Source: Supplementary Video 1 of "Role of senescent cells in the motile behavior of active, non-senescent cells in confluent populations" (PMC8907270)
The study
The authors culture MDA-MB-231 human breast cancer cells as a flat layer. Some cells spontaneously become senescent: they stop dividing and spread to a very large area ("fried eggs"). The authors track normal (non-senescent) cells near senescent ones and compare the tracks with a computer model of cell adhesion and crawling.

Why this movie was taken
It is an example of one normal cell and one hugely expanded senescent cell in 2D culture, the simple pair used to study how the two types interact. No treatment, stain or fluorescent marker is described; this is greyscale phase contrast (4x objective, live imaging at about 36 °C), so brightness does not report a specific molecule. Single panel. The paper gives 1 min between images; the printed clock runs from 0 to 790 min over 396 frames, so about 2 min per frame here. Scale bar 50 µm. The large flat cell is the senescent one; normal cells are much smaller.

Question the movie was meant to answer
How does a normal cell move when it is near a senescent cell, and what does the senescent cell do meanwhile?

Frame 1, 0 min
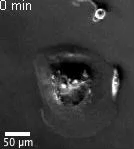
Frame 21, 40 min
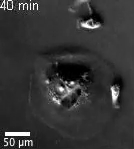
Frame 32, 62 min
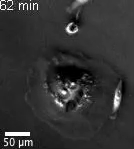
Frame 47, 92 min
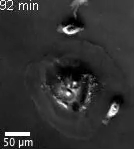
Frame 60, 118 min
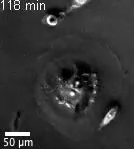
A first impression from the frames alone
The senescent core turns one way, holds, then turns back. Seen: two bright bodies stay about 22-28 µm apart while the line joining them swings by roughly 45-50° by about 144 min, holds to about 314 min, and returns to near or past its starting angle by 790 min. The nearly fixed spacing fits rotation of a unit better than separate drift. Established: nuclei and perinuclear material can be rotated by microtubule motors or actomyosin flow. Inference: a turn that reverses suggests a changing torque as margin tension is redistributed, rather than a fixed chiral swirl. The background does not mention rotation.

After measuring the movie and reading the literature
Spots in a senescent cell twist, then untwist
In one giant ageing (senescent) cancer cell, three bright spots in and beside what looks like the nucleus turned together by about 48 degrees, paused, and then turned back in steps to about where they started, though it is not shown that the whole nucleus turned back with them.

The movie was made to show a normal breast cancer cell crawling round a giant senescent one. The first reader looked inside the senescent cell and saw two bright bodies swing round each other and back. That motion is real, in the one cell available.

I tracked both bodies through all 396 frames and checked identities where a third speck appears. Their joining line turns counter-clockwise from 21° to about 65° in 100 min, wobbles until about 314 min, then returns in three clockwise steps of about 30°, 16° and 17°, ending at 12°. Two points cannot show that a unit rotates, so I added a third body. It follows the pair (slope 0.96, r = 0.96), and the direction between the two outer bodies also turns out and back. Rigid rotation fits the three to about 1 µm; translation alone leaves about 8 µm during the hold.

What turns is less clear. The first reader's 'granular core' is too broad: granules further out do not follow. The natural reading is a nucleus with attached bodies. Inner texture supports this for the first turn (90% of 42 frame pairs) but contradicts it for the return (18% of 66 pairs), although the same method sees both turns when the bodies are left in. This matches a condition the first reader listed as refuting. Shading and overlying granules might hide a return, but I cannot show that. A perinuclear group swinging without the nuclear body remains a strong rival.

The proposed cause, torque changing with margin tension, is untested. Turns overlap by eye with margin extension or retraction, but lamella motion did not predict the sign of turning, and my attempt to trace the margin failed. Coupling to the orbiting neighbour is weak. The group's reversal does rule out a constant, single-handed drive acting on it.

The source paper says senescent cells barely move and reports no turning inside them. Figure 1d shows this cell with only the neighbour's track, and Figure 2 plots only normal cells. The other two movies are simulations, so repetition is not testable. Nuclear rotation itself is known: Caco-2 nuclei turn at about 50°/h, always clockwise, and fibroblast nuclei follow actin swirling. I found none in senescent cells. This is a modest new case, and the return of the three bodies is its unusual part.

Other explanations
1. A perinuclear group (A, B, C and attached material) swings while the nuclear body does not turn back with it (about 35%). For: inner texture misses the return; outer granules do not follow. Against: A lies inside the round profile and moves rigidly with B and C; inner texture does follow the first turn.
2. Unrelated mixture: true nuclear turn first, later rearrangement of the bodies at different depths (about 15%). For: the asymmetry in a check. Against: residual stays near 1 µm throughout.
3. Separate drift or identity swap (under 3%). Against: checks.
4. Camera rotation or splicing (under 1%). Against: outer texture does not turn with the group; no duplicated frames. No background fiducial was tracked.

Rivals for the cause:
5. Counter-torque from the encircling neighbour (about 10%). For: over the first 144 min it orbits clockwise by about 49° while A-B turns +49°; zero-lag rate correlation -0.29, shift-null 95% 0.27. Against: both angles share A as origin, many lags were examined, and the neighbour's angle changes little in clockwise step 2.
6. Side effect of core translation (about 15% for step 1). For: 0.65 µm/min around frames 141-165 against a median of 0.19. Against: rate against vx has p = 0.15.
7. Constant one-handed swirl. Excluded for the three-body group by its reversal; switching chirality is not excluded.

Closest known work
- PMC12387757, the nearest (opened by search terms). Isolated Caco-2 carcinoma cells: nuclei rotate with the cytoplasm, always clockwise, about 50°/h, for over 8 h, driven by dorsal concentric actomyosin. Same: a turn of similar speed in a round, spread cancer cell. Different: one-way, cytoplasm co-rotates, not senescent. It also cites MDCK rotation in either direction and a theory in which direction is chosen spontaneously.
- PMC6432717 (opened by search terms). Nuclei follow counter-clockwise actin swirling in fibroblasts on islands, and drug-induced swirling in keratinocytes. No spontaneous reversal in the passages read.
- PMC6237597 (opened by search terms). Mentions nuclear rotation in Caco-2 sheets.
- PMC3972233 (opened by search terms). Its abstract reports oscillating nuclear movement in glioma cells on patterns; it cites papers on dynein-driven nuclear rotation.
- PMC2819424 (dynein and nuclear rotation): could not be opened.
- PMC12621461: search opening only; altered nucleus-cytoskeleton coupling in senescent fibroblasts.

Left as new: the setting (one spontaneously senescent MDA-MB-231 cell) and the stepwise return of the group. Searches found no report in senescent cells, but search covers titles and abstracts only.

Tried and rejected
- First C track drifted to other specks; replaced by lab-angle continuity with forward/backward agreement.
- Frame-to-frame annulus registration passes a synthetic ±7° control but accumulates error; repeated at long lag with masked bodies. Both fail to show the return in inner texture.
- Signed margin radius by sector: the traced edge followed the core boundary and the mask, not the margin, in most sectors. Its correlations (r = 0.55 at 315°, 0.38 at 0°, p <= 0.04) are discarded as contaminated.
- Lamella motion energy against turning rate: 14 tests, no signed link. A weak test, not proof of absence.
- Neighbour coupling and core-velocity coupling: not convincing.

